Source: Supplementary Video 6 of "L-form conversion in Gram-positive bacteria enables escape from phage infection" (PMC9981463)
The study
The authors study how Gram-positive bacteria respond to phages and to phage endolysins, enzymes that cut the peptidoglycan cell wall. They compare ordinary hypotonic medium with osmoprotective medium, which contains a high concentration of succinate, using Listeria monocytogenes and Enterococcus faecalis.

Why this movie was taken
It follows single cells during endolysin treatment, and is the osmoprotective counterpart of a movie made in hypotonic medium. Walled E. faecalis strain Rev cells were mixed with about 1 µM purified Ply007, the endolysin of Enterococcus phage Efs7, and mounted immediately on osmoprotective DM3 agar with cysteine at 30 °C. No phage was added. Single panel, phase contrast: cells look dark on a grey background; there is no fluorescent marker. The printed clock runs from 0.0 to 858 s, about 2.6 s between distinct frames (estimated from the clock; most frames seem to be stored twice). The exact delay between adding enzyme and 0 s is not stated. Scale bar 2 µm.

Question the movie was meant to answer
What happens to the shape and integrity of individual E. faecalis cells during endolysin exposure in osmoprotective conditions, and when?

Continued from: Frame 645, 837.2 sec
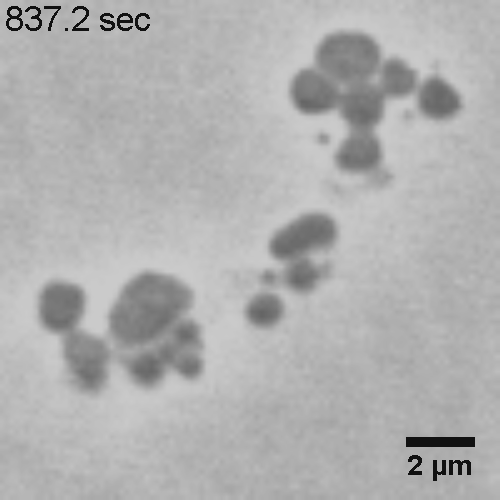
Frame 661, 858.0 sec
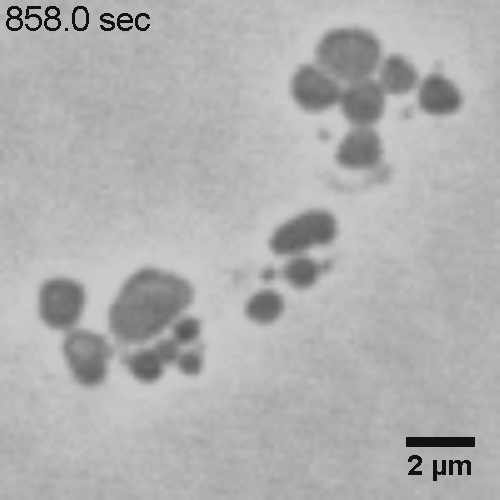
The enterococci stay close to their plateau to the end of the recording: no cell lyses, extrudes a new body or separates in these last 21 seconds. Focus improves by 842.4 s and then holds, showing smooth, sharply bounded bodies, so the exposed membranes still retain cytoplasm in succinate. The plateau is not a complete stop: the free sphere and the escaped end sphere are now about a tenth larger in projected area than at 340 s, consistent with slow water uptake or flattening. The arch body, now over 2 µm long, is paler than the small dark spheres, consistent with dilution, although phase contrast also lightens the interior of large objects.

The three-lobed segment's bud and lobes are sharp together again. The bud covers about 0.37 µm², roughly twice its size at 550 s, and the middle cell is thin and pale between dense neighbours, so cytoplasm has probably passed slowly into the bud. The lower doublet's pale upper half lies within one smooth outline, leaving dilution or thickness unresolved.

The lysed cell's crescent remains as probable wall debris. Overall, Ply007 removed wall-imposed shape asynchronously over minutes, while most cells survived structurally; viability is not shown.

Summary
*Enterococcus faecalis* holds its ovoid, chained form with a peptidoglycan wall that restrains turgor. Ply007 cuts this wall from outside, while succinate lowers the osmotic push on the exposed membrane. The cells stay largely walled until about 26 s, when a stub appears on the free doublet. By 33.8 s the round mid-chain cell has a dark side lobe, which lengthens into an arch, so cytoplasm probably leaves through a local breach. Two cells leak early: the small pale cell is hollow by 36.4 s, and a straight-stretch cell pales from about 36 s and collapses to wisps by 132.6 s. A straight-stretch neighbour bulges from 46.8 s and is compact by 96.2 s. By 205.4 s the free doublet is a near-sphere. The cell beside the arch shrinks and drains into it by 252.2 s. The end cell escapes as a sphere by 317.2 s. The three-lobed segment lags, forming a knob by about 525 s that slowly enlarges to the end. The straight-stretch body recoils into two lobes between 733 and 741 s. Most cells thus lose wall-imposed shape without losing dense cytoplasm.

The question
The movie answers the shape question clearly, and the integrity and timing questions partly. Most enterococci change from ovoids to rounded or irregular bodies that stay phase-dark: compare 0.0, 205.4, 431.6 and 858.0 s. Individual extrusions are clearest at 33.8–96.2 s and 286.0–317.2 s. Two cells visibly lose their contents, both starting before about 40 s, and one more empties into a neighbour without net loss. Change is asynchronous, starting between roughly 26 s and several minutes. True onset is unknown because enzyme contact preceded the clock. In the hypotonic companion (Supplementary Video 5) the first dense cells ghost at about 64–77 s and all are ghosts by about 259 s, so survival here fits osmotic protection, though each movie shows one small group. Wall removal, membrane sealing and viability are inferred, and without a no-enzyme control this movie alone cannot assign the shape change to Ply007.

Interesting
Neighbouring cells can become one protoplast. The cell beside the arch shrinks to a tip and is drawn in by 252.2 s, yet their summed area barely changes: about 2.6 µm² at 23.4 s, 2.9 µm² from 205 to 281 s, and 3.4 µm² at the end. Most of the arch's growth is therefore its neighbour's contents. The merger is fairly sure; whether it used an unfinished septum or fusion of exposed membranes is unknown. A membrane dye plus photobleaching of cytoplasmic GFP before enzyme addition would show which neighbours are already connected. The free doublet poses the same question.

Breach sites seem to be set early. The stubs at 26–39 s mark where both doublets later bulge, and the companion cryo-tomogram (Supplementary Video 9) shows a round, cytoplasm-filled bud joined to a cell by a narrow neck. That the stubs are membrane is likely, not proven. A membrane dye would tell.

Neighbours in the same enzyme yield minutes apart, and the three-lobed segment releases only a narrow, slowly growing bud. Wall age, division stage or enzyme access could set resistance. The delay is clear, its cause is a guess. Labelling new wall with fluorescent D-amino acids and tracking tagged, catalytically inactive Ply007 would test whether binding or breach position follows wall age.

